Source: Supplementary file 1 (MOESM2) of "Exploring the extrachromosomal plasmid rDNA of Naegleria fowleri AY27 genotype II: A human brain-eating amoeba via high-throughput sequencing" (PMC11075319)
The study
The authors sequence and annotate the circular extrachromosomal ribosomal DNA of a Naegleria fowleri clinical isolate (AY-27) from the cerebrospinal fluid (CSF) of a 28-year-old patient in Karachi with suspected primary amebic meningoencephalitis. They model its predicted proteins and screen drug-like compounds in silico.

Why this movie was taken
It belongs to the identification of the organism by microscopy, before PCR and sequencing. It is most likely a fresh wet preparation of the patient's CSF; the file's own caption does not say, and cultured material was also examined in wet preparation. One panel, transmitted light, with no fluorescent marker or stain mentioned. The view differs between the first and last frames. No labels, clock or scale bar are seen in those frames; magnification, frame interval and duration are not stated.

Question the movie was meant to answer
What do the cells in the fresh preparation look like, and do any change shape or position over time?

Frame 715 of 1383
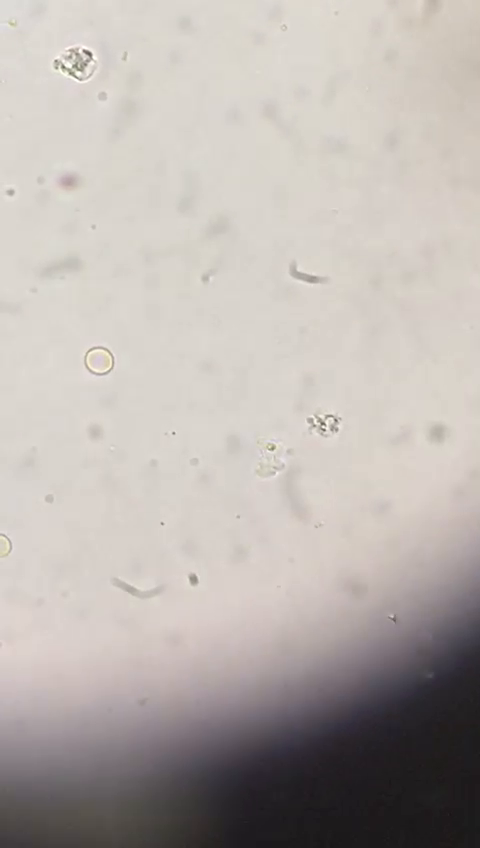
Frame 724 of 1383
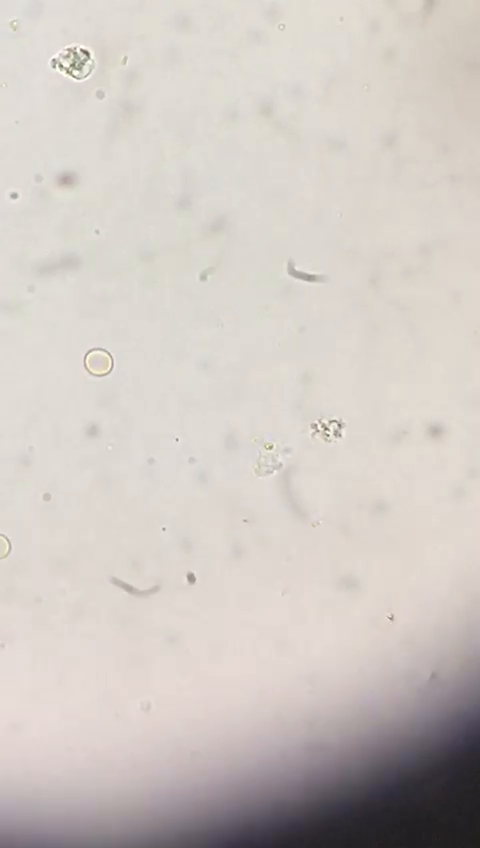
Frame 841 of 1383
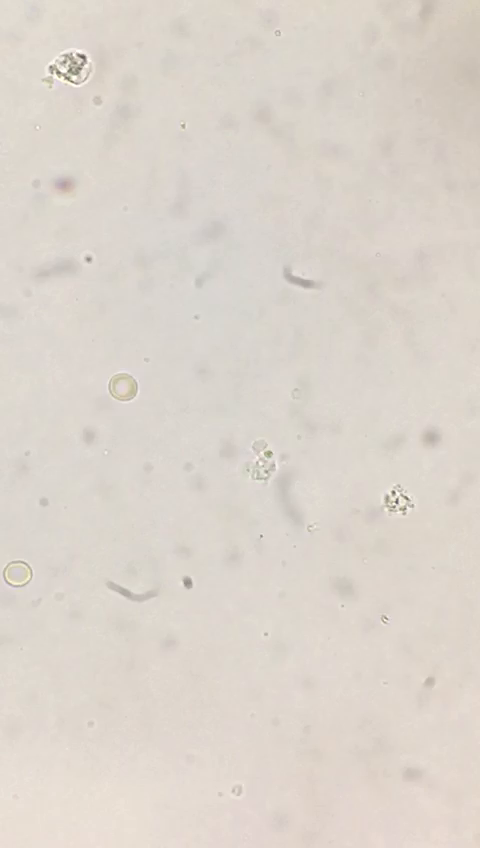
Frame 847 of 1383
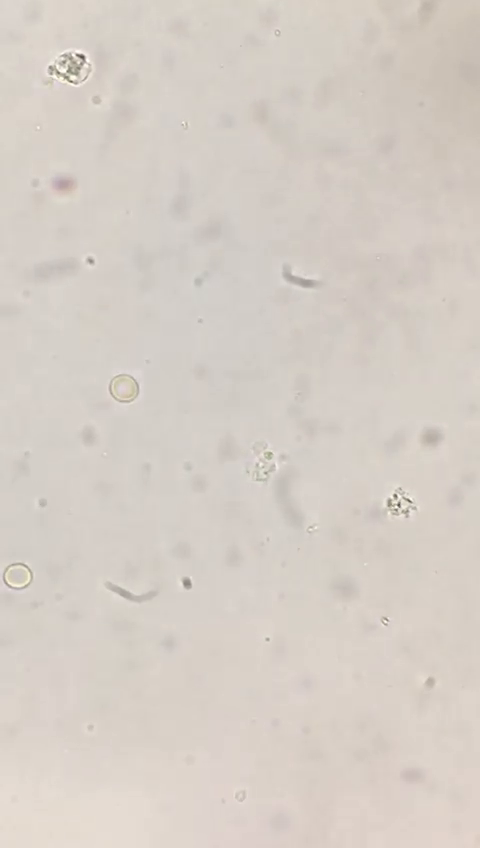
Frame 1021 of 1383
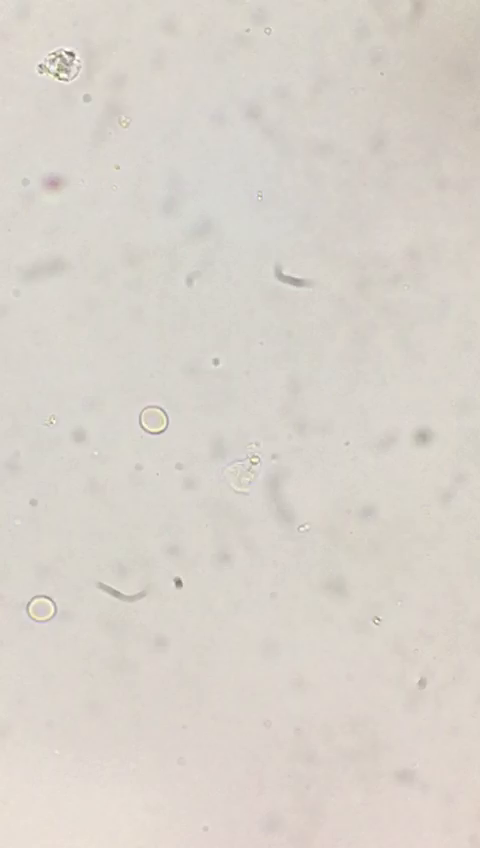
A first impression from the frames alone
The anchored central cell spreads a clear lobe partly against the flow, and its rear follows. Seen: a pale, granule-poor lobe widens on a side partly facing upstream, and the refractile inclusion at the opposite end later follows it. The rings keep drifting steadily down and to the right, and the other anchored cell keeps its place. Known: amoebae and leukocytes extend an actin-rich or pressure-driven front and then contract the rear. Inference: dragging by the fluid cannot easily create a lobe that points upstream, so this is the strongest sign of a living, motile cell. It does not separate Naegleria from a macrophage or neutrophil.

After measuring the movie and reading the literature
One cell crawls across the current
In the patient's spinal-fluid film, one of two attached cells pushes out a clear lobe sideways to the slow current and its rear follows, which looks like the ordinary crawling the authors' group has already described for this sample.

One of the two attached cells in view crawls, and this is what the movie was filed to show. Flow-off, inhibitor, fixed-cell and identity controls do not exist here, so what drives the motion, and which species this is, remain untested.

Between frames 835 and 1021 the central cell puts out a pale, granule-poor lobe on its left and lower-left side. Its granular rear, marked by a bright inclusion, then shifts the same way. Specks across the field drift down and right at about 40 degrees. Since none of those came near the cell, I tracked the flow there separately: five tracks within 65 px during the event run at 29-40 degrees. Later near tracks scatter more, up to 104 degrees, probably where a passing ring was picked up.

Across that flow the lobe's edge goes from 14.5 px (859-880) to 27.5 px (982-1024), and the inclusion moves 6.5 px from 835-853 to 982-1024 and 17 px by 1111-1150. Over 763-1363 the inclusion crosses 33 px while a ring travels 153 px downstream; along the flow it shifts about 4 px early and then little. Drag would carry the cell along the current, so active crawling is the best explanation. The upper cell, measured alike, shows no lasting change, though debris disturbs one edge at 835-880.

Two corrections. First, the lobe goes across the flow, not against it: the strictly upstream gain is small, depends on the probe and is over by about 870. Second, focus changes at 853-859, so the lobe's sudden sharpness is partly optical. Growth after that, and comparison with earlier bright-focus frames (13.5 px), show that focus is not the whole story. The downward edge is not monotonic, and the downstream edge barely moves.

By eye the front turns several times in the movie, so one cell gives no evidence of guidance by flow.

That it is Naegleria is inferred. The paper cites this file for protruding pseudopodia in fresh CSF; the figures opened show a gel, a map and a tree. The nearest paper opened, from the same isolate, describes motile CSF trophozoites with eruptive pseudopods and has its own video. Another on sample A-27 warns that motile macrophages look alike, and PAM CSF is rich in neutrophils. No nucleus or marker settles it.

Naegleria crawling by protrusions and blebs is documented, as are lobopods of N. fowleri from CSF. The observation is real for one cell, already in the source paper in substance, and of low interest.

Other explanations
1. Focus change creates the outline. For: switch at 853-859, lobe sharpens suddenly. Against: the edge keeps growing 883-979 afterwards; 27.5 px compared with 13.5 px in earlier bright-focus frames; kymograph streaks run through; the inclusion itself moves. About 3% as the whole cause; it does explain part of the early leftward/upstream jump.
2. Passive drag or rolling. For: cell sits in a flow; inclusion shifts 4 px downstream at 763-823. Against: 33 px across-flow displacement with about 3 px net along flow, and near-cell flow at 29-40 degrees in the event. About 3%; no flow-off control, and only 5 near tracks.
3. Neutrophil or macrophage instead of Naegleria. For: PAM CSF is mainly neutrophilic; HL-60 cells crawl with pseudopods; look-alike warning. Against: group reports motile amoebae and PCR positivity for this sample. About 25%; identity of this cell untested. This rival concerns identity and does not compete with living motility.
4. Passive blebbing of a dying cell. For: rounded lobes late. Against: sustained displacement with rear following. About 3%.

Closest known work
Nearest: PMC9339544 (opened, passages). Same isolate AY-27; supplementary video 1 of motile trophozoites in CSF, continuous shape change, eruptive pseudopods, 12-15 µm, about 1 µm/s. It may be the same or sister footage; I could not view it. Left as new: only the measurement that this one lobe runs across the flow, which is a detail and not a new biological finding.
PMC11614516 (opened, passages): sample A-27, near-identical wording; warns about motile macrophages.
PMC7459727 (opened, passages): N. fowleri from CSF, wide lobopods of rapid formation, with video; no flow measurement in the passages read.
PMC13598255 (opened, passages): N. gruberi crawls with lamellar protrusions and blebs; cultured cells, other species.
PMC2719787 (opened, passages): CSF wet mount for motile amoebae; amoebae can be mistaken for macrophages.
PMC5461030 (opened, passages): actin-pseudopod motility across species, including neutrophil-like cells.

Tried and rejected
Automatic gradient masks leaked through the pale lobe, so edge probes and kymographs were used. The first upstream probe appears to have struck a fixed dark blur about 30 px out and was repeated with a shorter range. The field-wide speck set had no track within 45 px of the cell, so near-cell flow was tracked separately. Speeds in µm/min not claimed. Focus-only and drag-only explanations were tested and judged insufficient. One literature search for crawling relative to flow showed no Naegleria cross-flow report in its titles and openings.

